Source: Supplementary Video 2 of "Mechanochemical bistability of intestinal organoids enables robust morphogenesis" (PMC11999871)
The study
The authors combine a physical model with live imaging of mouse small-intestinal organoids, closed epithelial shells around a fluid-filled lumen, to ask how cell tension and lumen volume together influence the shape of crypts (stem-cell regions) and the villus region.

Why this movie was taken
It is one of the lumen perturbation recordings. An organoid expressing LifeAct-GFP (reports F-actin) is filmed by light-sheet microscopy from about day 3.5, a stage the authors call bulged. The text links it to prostaglandin E2 (PGE, 0.5 µM), used to perturb lumen volume; the caption does not name the drug, and the exact time of addition relative to the first frame is unclear. Left: apparently a single plane through the middle, as in the companion videos. Right: maximum z projection. Colour appears to be a GFP intensity scale, dark blue low to yellow-white high. One stack every 30 min; clock 00:00 to 17:30 h. Scale bar 50 µm. Other objects in the right panel are not identified.

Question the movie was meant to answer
How do the organoid's lumen, epithelium and overall shape behave over time under this treatment at this stage?

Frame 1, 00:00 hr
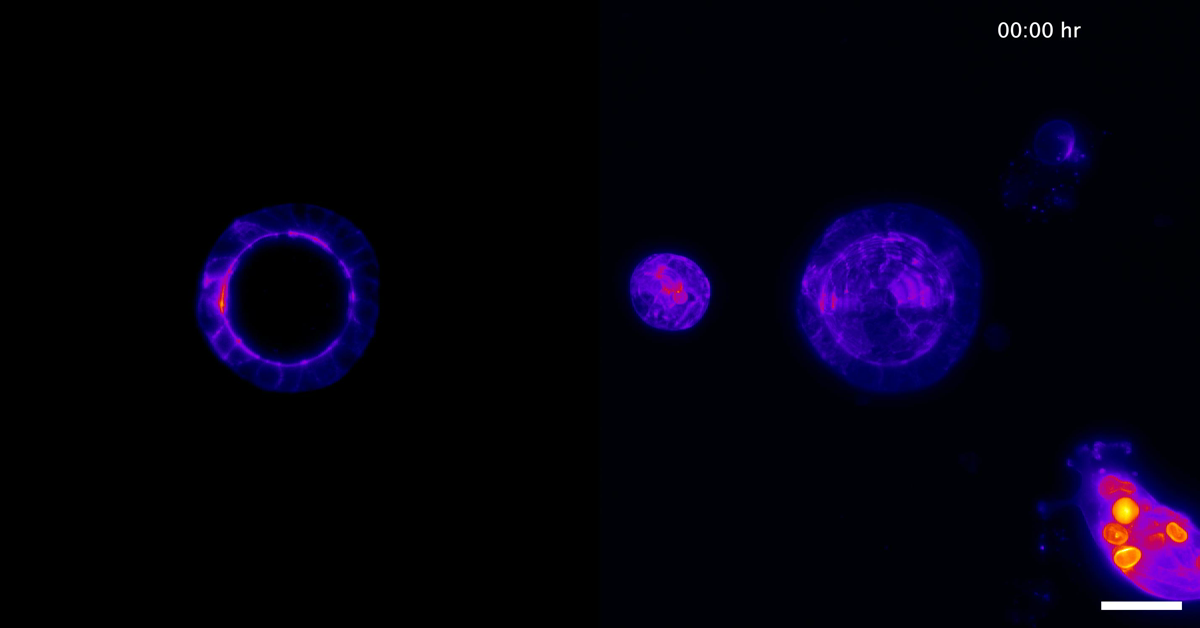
The organoid is a closed, one-cell-thick epithelium that holds fluid under pressure: tight junctions seal the cells, ion transport draws water into or out of the lumen, and each cell's actomyosin cortex resists or bends the wall. In this single-plane view, the shell is about 110 µm across around a lumen of nearly 80 µm, with columnar cells roughly 17 µm tall. LifeAct-GFP marks F-actin most strongly along the lumen-facing apical surface, as expected for brush border and junctional actin, and more faintly along lateral borders. One flank has a much brighter apical patch and brighter lateral borders; this could be a contractile early crypt region, but cell-to-cell differences in reporter expression are also possible.

In other work on these organoids, apical contraction bends crypts outward while villus enterocytes absorb lumen fluid, and the volume loss helps crypts deepen. PGE should oppose this, because it raises cAMP and drives CFTR-dependent chloride secretion, with water following. The test is whether a fuller lumen holds the wall open against crypt bending.

At present the lumen is round and open and the wall nearly even, with at most a slight corner on the actin-rich side and no budded crypt. That fits an inflated shell, but one frame cannot show whether PGE has already acted.

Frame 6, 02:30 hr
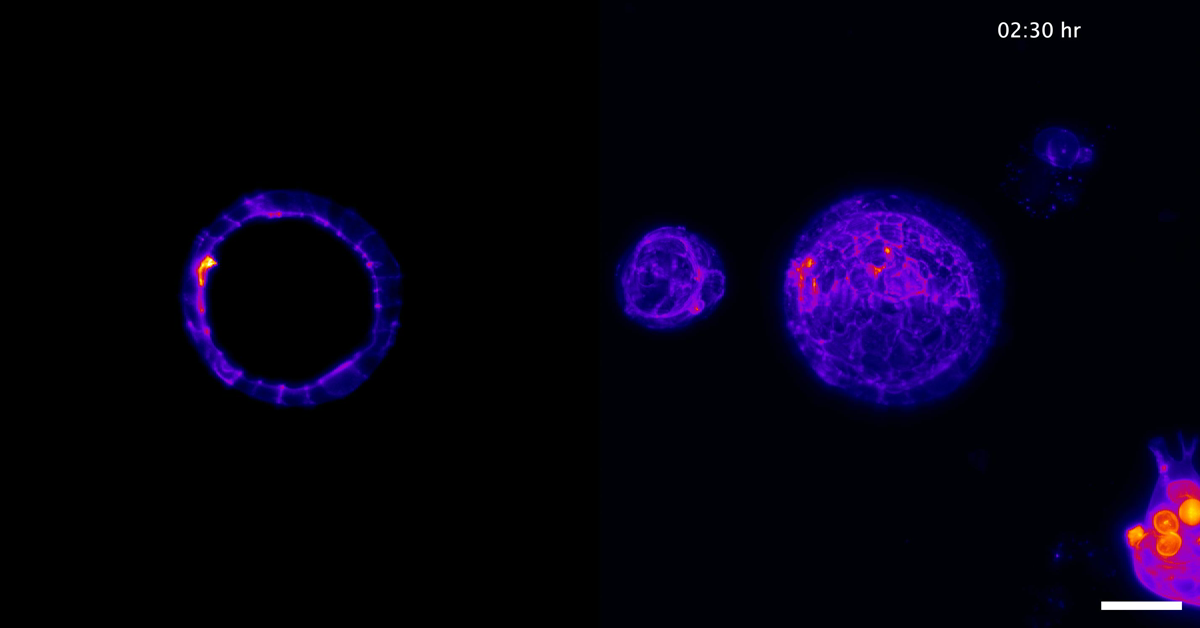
The epithelium secretes fluid into the sealed lumen, stretches thin, then loses much of that fluid abruptly. Within 30 minutes the organoid swells from about 110 to nearly 150 µm, then holds near 165 µm from 01:00 to 02:00. This fits PGE-driven chloride and water secretion. Columnar cells flatten to a wall only about 6–8 µm thick, so existing cells accommodate the roughly sevenfold lumen gain mostly by stretching. One flank, away from the actin-rich patch, keeps somewhat taller cells, about 12 µm high, so stiffness or contractility may already differ around the shell. Apical F-actin dims as the area expands.

Between 02:00 and 02:30 the shell recoils to about 135 µm, losing over half its lumen fluid, and the cells become taller again. A brief rupture that reseals is likely: in a companion recording, a PGE-treated organoid visibly tears its thin wall, shrinks and closes around a bright myosin knot. Here no hole is caught, but an intense F-actin clump now juts into the lumen from the actin-rich flank and could be such a closure, though local contraction or a cell being expelled would look similar. The small neighbouring organoid stays expanded, arguing against a shared loss of drug action. The general LifeAct brightening mostly reflects cortex packed back into less area. No crypt has budded.

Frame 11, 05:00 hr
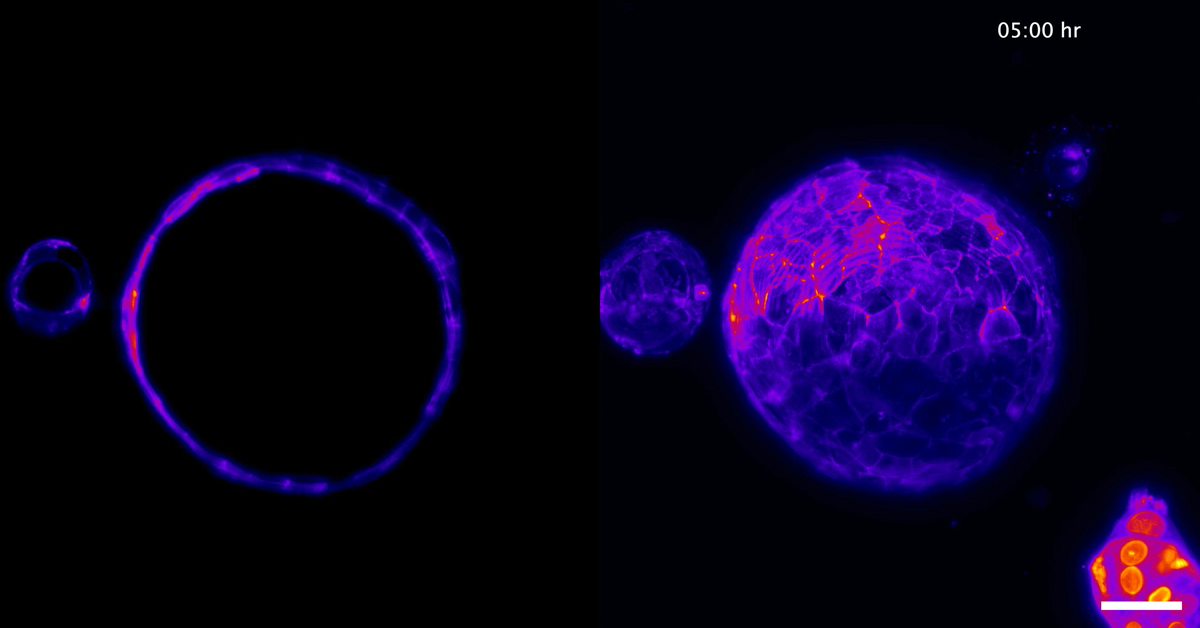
The epithelium resealed and kept secreting: between 02:30 and 05:00 the shell refilled from about 135 to 215 µm, fastest in the first half hour and slower later, for roughly another sixfold lumen gain. Refilling without a visible lag favours a brief leak over a switch to absorption. The shell also passes its earlier 165 µm plateau, so that size was not a fixed stretch limit.

The cells flatten again, and their apical area rises roughly threefold. LifeAct now diverges around the shell. From about 04:00, apical signal on the actin-rich flank climbs to about one and a half times its 02:30 level, and junctional outlines and vertices there brighten. The opposite wall dims by about a quarter as its cells broaden, and the neighbouring organoid dims slightly. Stretch alone cannot explain the local gain, so these cells are probably reinforcing apical and junctional actin under tension. Fine parallel lines cross bright and dim cells alike and follow the shell's curvature, so they fit optical-section steps better than stress fibres.

The flank with somewhat taller cells stays about 12–15 µm thick against 8–10 µm elsewhere, so the stretch is shared unevenly. The actin-rich flank stays smooth, so any contraction there has not bent a crypt outward against the filled lumen.

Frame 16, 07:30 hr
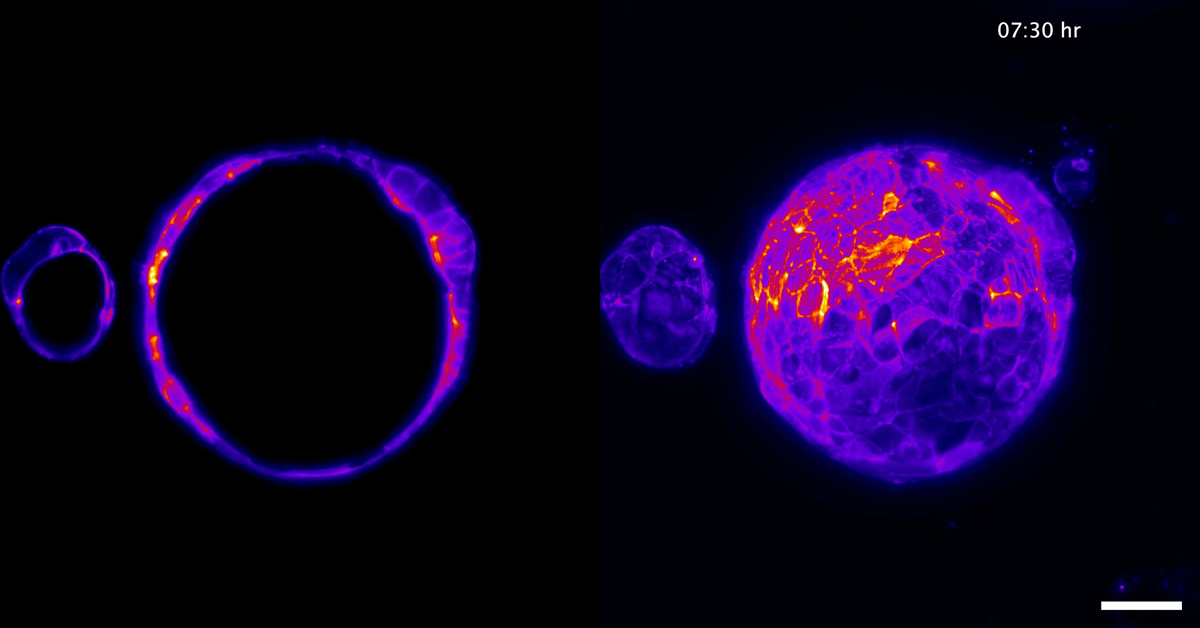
The organoid has stopped net swelling and is now sorting its wall into thick and thin regions. The shell stays near 210–215 µm, and the lumen even shrinks slightly until 06:00 before recovering, so fluid gain and loss are nearly balanced. Secretion may have weakened, or wall tension and leakage may now offset it.

Despite that steady size, the flank with somewhat taller cells thickens strongly, from about 15 µm at 05:00 to roughly 25 µm by 07:30. Its cells bulge outward on their basal sides, and LifeAct along their lumen-facing surfaces nearly doubles, while much of the wall on either side remains near 10 µm. Apical contraction pulling cells together, with more compliant neighbours yielding, would explain this. Crowding or a change in the sectioned region could contribute, although the surface pattern shows little rotation.

The actin-rich flank also brightens by more than half, its cells outlined by an intense junctional network and a few filled with signal. The neighbouring organoid does not brighten, which argues against a change in imaging. With little further stretch, this suggests actin assembly, contractile gathering or more reporter in these cells rather than a passive effect of inflation.

The thick patch may be an early crypt domain, but the lumen has no pouch there: cells have heightened without the apical surface bending outward.

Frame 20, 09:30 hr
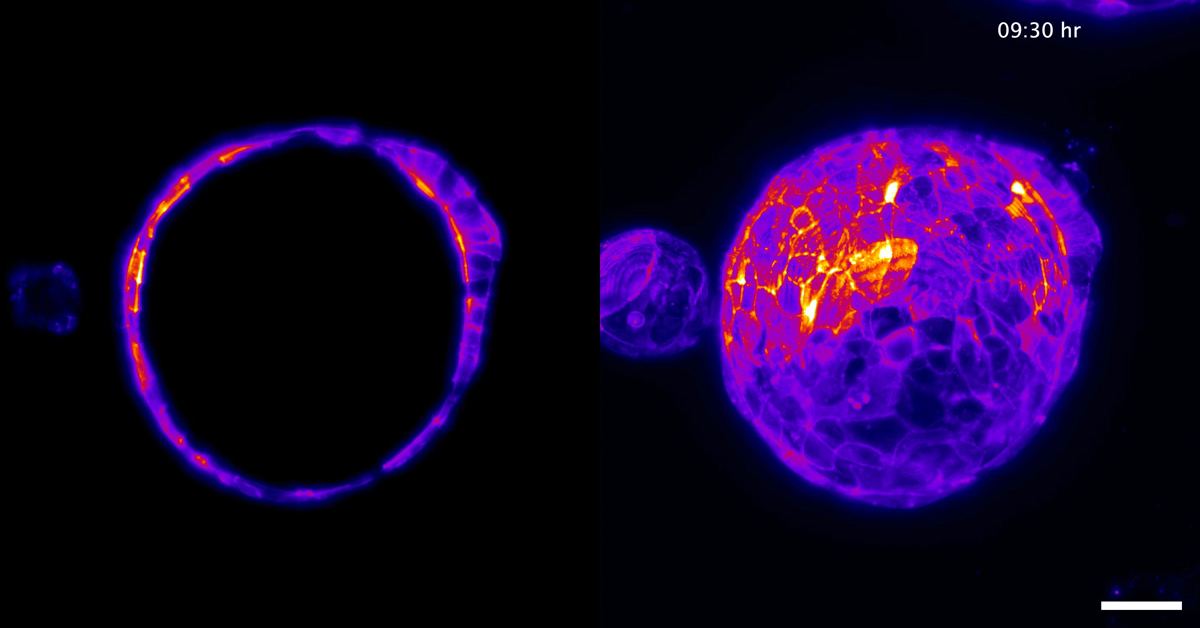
The epithelium returns to net swelling after the pause. Outer diameter rises from about 215 to 238 µm by 09:00 and then barely changes. Lumen volume grows roughly 1.4-fold, which means secretion again outpaces leakage and absorption.

Most of the wall stays thin, but the thick patch resists this stretch. Its cells remain about 25 µm tall, line up as narrow columns and now share an almost continuous apical F-actin band, whose signal has risen by roughly half since 07:30. Active apical tension or local stiffness probably keeps them columnar while thinner neighbours supply most of the new area. The apical surface, uneven at 07:30, now follows the lumen's curve, consistent with pressure pressing it flat. The patch still bulges only basally, with no crypt pouch.

On the actin-rich flank, cell outlines brighten further and a few cells become intensely filled, while the neighbouring organoid changes little. This suggests that actin or reporter is accumulating in particular cells and at their junctions under load, although changed viewing depth could contribute.

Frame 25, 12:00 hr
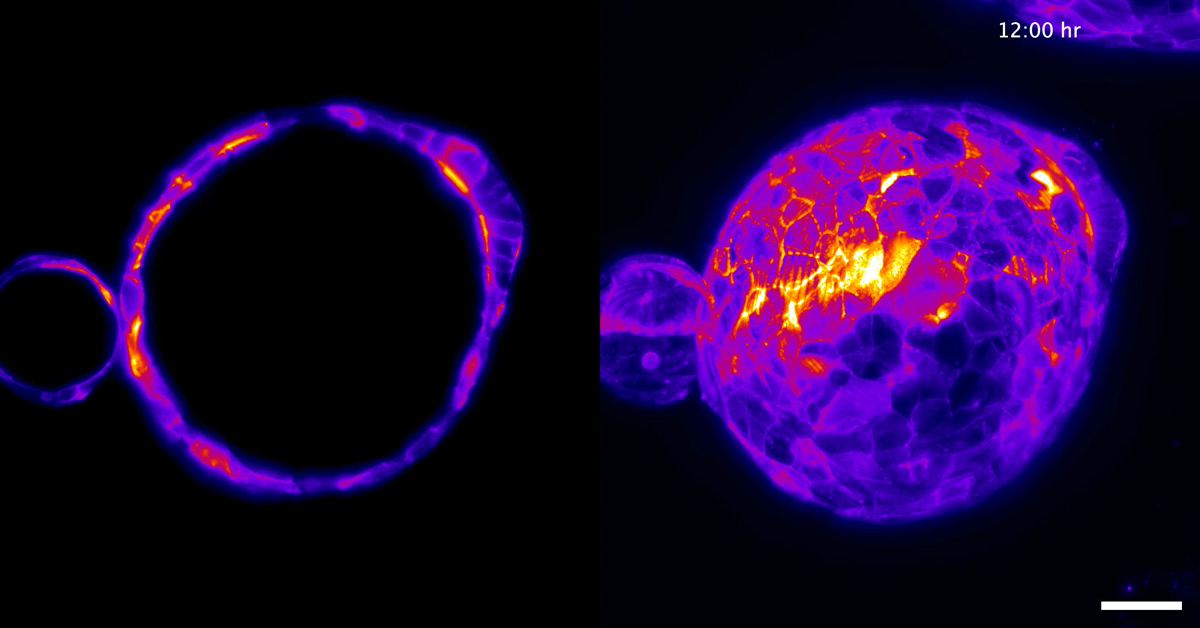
The epithelium keeps filling: outer diameter in the projection rises from about 236 to 263 µm, mostly between 10:00 and 12:00, for roughly a 1.4-fold gain in enclosed volume. The neighbouring organoid swells from about 80 to 99 µm until the two press together, so net secretion is shared, as expected from a drug acting on both. The sectioned lumen narrows at 12:00 although the projected outline still grows slightly, so that narrowing is more likely a shifted plane than fluid loss.

The thick patch still holds its columnar shape, but the intermediate-height cells bordering it flatten, suggesting that stretch recruits the weaker margin first. Its apical F-actin band stays strong until 11:30, then dims and looks patchier; relaxation is possible, but so is the shifted section. It still bulges basally without a crypt pouch.

The actin-rich flank gains a larger bright patch, probably actin assembly under load. The concentric stripes crossing it also appear on the neighbour, so they reflect optical-section steps and say nothing about fibre direction.

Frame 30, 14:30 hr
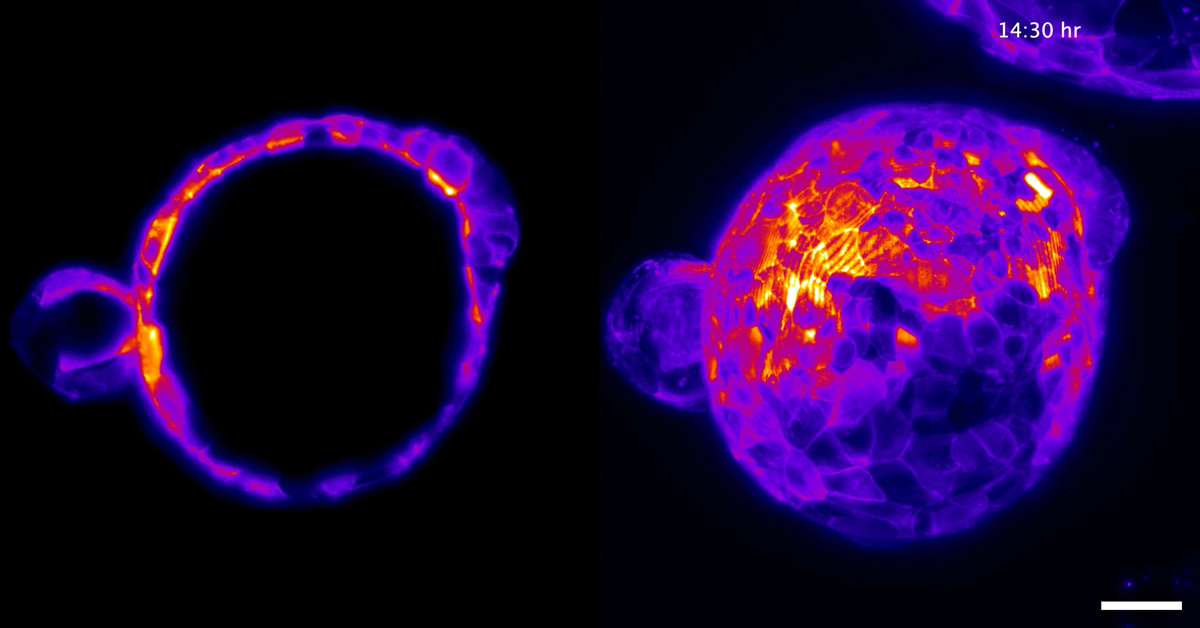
The epithelium has slowed toward fluid balance: outer height in the projection rises only from about 260 to 273 µm, with a small dip at 13:00, so secretion is now nearly matched by leakage, absorption or wall tension. Between 14:00 and 14:30 the sectioned lumen narrows by about 10% and parts of the wall thicken, but the outline hardly shrinks. A modest fluid loss is possible; a shifted section is at least as likely, because the sectioned lumen has swung by a similar amount since 12:00 with much smaller changes in the outline. The neighbour's lumen likewise seems to close and reopen without its outline collapsing, and no opening joins the two lumens.

The thick patch resists stretch more distinctly, reaching roughly 30 µm as its cells round outward basally. Its apical F-actin band was strong again from 12:30 to 14:00, so the dimming at 12:00 was not lasting relaxation. At 14:30 the band is again interrupted, beside a large rounded cell at the patch margin, which may also reflect the shifted section. Active apical tension probably keeps these cells gathered, yet their lumen-facing surface stays nearly straight, without a crypt pouch.

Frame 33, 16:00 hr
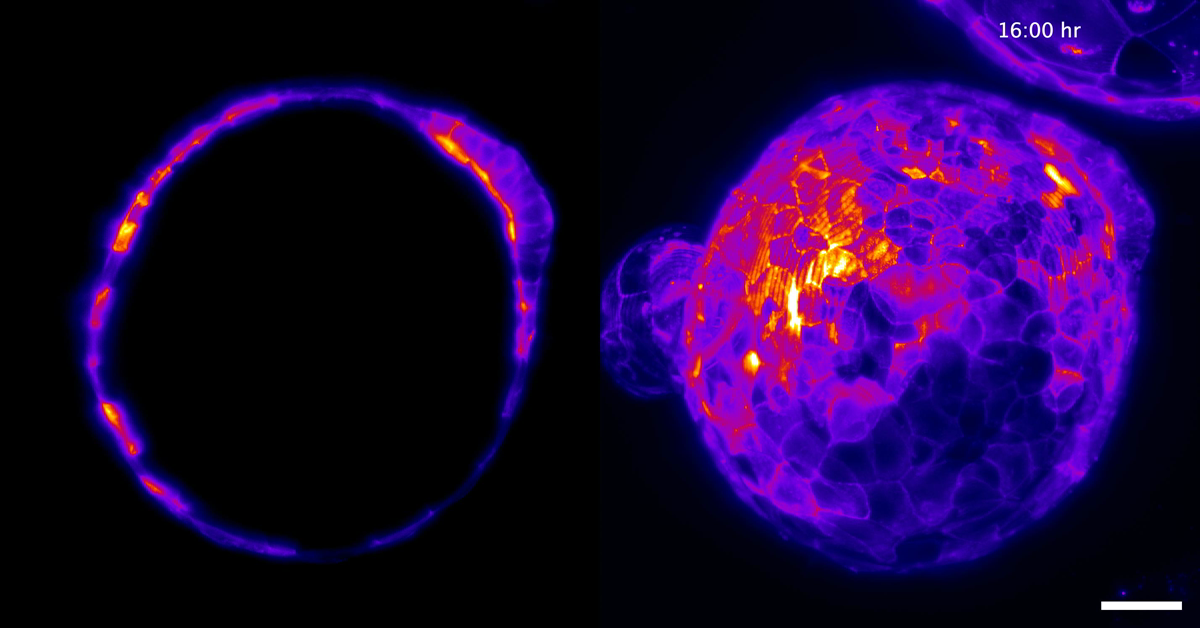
The epithelium is filling again, so the near-balance I described at 14:30 was another pause: the projected outline grows stepwise from about 272 to 305 µm tall and widens similarly, roughly a 1.4-fold volume gain. Secretion therefore again exceeds leakage and absorption. The sectioned lumen appears to grow even more, and the neighbour disappears from that plane while remaining in the projection, so the plane has probably shifted relative to the tissue. This supports a section effect over fluid loss in the last note.

Cells outside the thick patch absorb most of the stretch. The wall opposite the actin-rich flank becomes a thin, dim sheet only a few micrometres thick, and cells there spread broadly. The thick patch stays columnar, at about 25 µm tall, with an almost continuous apical F-actin band. Apical tension or stiffness probably preserves its shape, but lumen pressure still appears to prevent outward bending, and no crypt pouch forms.

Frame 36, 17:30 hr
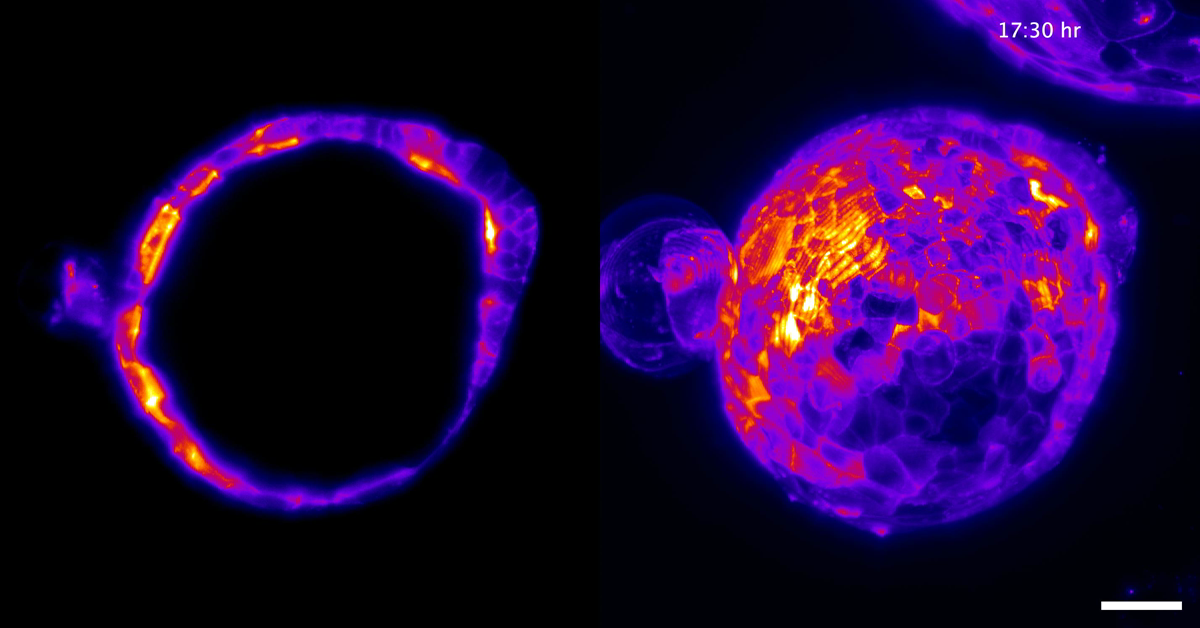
The epithelium abruptly loses much of its lumen fluid, its second collapse in the movie. Its outline levels off near 312 µm tall by 16:30 and holds through 17:00, then recoils to about 263 µm by 17:30. The sectioned lumen also shrinks, together implying roughly a 40% fluid loss. A rupture or junctional leak of the stretched wall fits the speed, and the wall shows a candidate site. At the pole opposite the top of the shell, one stretch of the wall is reduced to a faint bridge at 16:30 and 17:00, with a loose spur and specks on its basal side. By 17:30 that stretch is continuous again in section, while a bright F-actin knot pulls the nearby outline to a point. A tear that closes would explain this, but no open hole is seen and a shed or weakly expressing cell could look similar. The neighbouring organoids remain inflated, arguing against shared loss of drug action. Whether the wall has fully resealed is unknown because this is the last frame.

As tension falls, the thin wall between the actin-rich flank and thick patch rebounds to roughly 15–20 µm, while part of the opposite wall remains thin. Brighter LifeAct probably reflects cortex packed into less area, perhaps with added contraction.

The thick patch stays roughly 30 µm tall; its cells bulge basally and its apical F-actin band looks interrupted. The apical surface gains a slight corner but no crypt pouch, so this deflation alone has not produced budding within 30 minutes.

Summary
The organoid is a sealed epithelial shell in which secretion fills the lumen, leakage or absorption empties it, and the actin-lined wall resists stretch. From about 110 µm across at 00:00, it swells to about 165 µm by 01:00. It recoils to 135 µm at 02:30, then refills to 215 µm by 05:00 as columnar cells flatten. After a pause near that size until 07:30, it grows stepwise to about 312 µm tall by 16:30, slowing again between about 12:30 and 14:30. A second collapse brings it to 263 µm at 17:30.

The wall does not stretch evenly. One flank keeps somewhat taller cells during the early swelling and thickens from about 05:00, reaching 25–30 µm with strong apical F-actin, while broad, dim cells elsewhere supply much of the new area. The original actin-rich flank brightens but stays comparatively thin through most of the inflation. The thick patch bulges basally, yet its apical surface never folds into a crypt pouch. Together this suggests fluid pressure stretches compliant cells, while tension or stiffness keeps other cells tall.

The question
The movie answers this partly. The lumen expands greatly, in steps interrupted by two abrupt losses; the epithelium thins unevenly; and the organoid remains roughly spherical without a budded crypt. Compare 00:00, 05:00, 09:30 and 16:30, and the collapses at 02:00–02:30 and 17:00–17:30. This fits PGE-driven secretion keeping a bulged organoid open against crypt bending. In a companion recording from day 3 whose caption names no drug, the lumen instead shrinks and crypt pouches form within about 12 hours.

Cause is not established: that companion is not a matched control, the drug is linked to this movie only through the text, and its addition time is unclear. Crypt identity, pressure and tension are unmeasured. The final deflation is partial and followed for only one frame, so whether emptying would permit budding remains open.

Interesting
First, rapid fluid loss at 02:30 is followed by refilling, suggesting that the strained wall opens and reseals. I am fairly confident of the cycle, and rupture has support: a companion PGE-treated organoid visibly tears and closes, and here an F-actin clump marks the first collapse and a frayed stretch of wall precedes the second. No open hole is caught. Osmotically driven inflation and deflation cycles also occur in regenerating Hydra spheroids (PMC8664257). Fluorescent dextran, tagged ZO-1 and imaging every minute would separate leakage from absorption.

Second, the thick patch becomes distinct during inflation and stays columnar, perhaps because crypt-like cells contract more strongly. The companion PGE-treated organoid also keeps thick, basally bulging patches while the rest thins. Its persistence is clear; its identity is a guess. Lgr5 or Olfm4, lysozyme and villus markers would test identity; myosin imaging, laser cuts and local myosin inhibition would test mechanics. Draining the lumen would test whether it can bud.

Third, thinning may not account for all the enlargement: a rough shell estimate suggests wall tissue volume at least doubles, perhaps several-fold. Stretch could promote growth or division, or cells could swell. Confidence is low, because blur thickens the wall and, although a few cells look rounded for a single frame, no division was resolved. Nuclear counts, EdU and membrane-based cell volumes, with and without CFTR inhibition, would distinguish these.

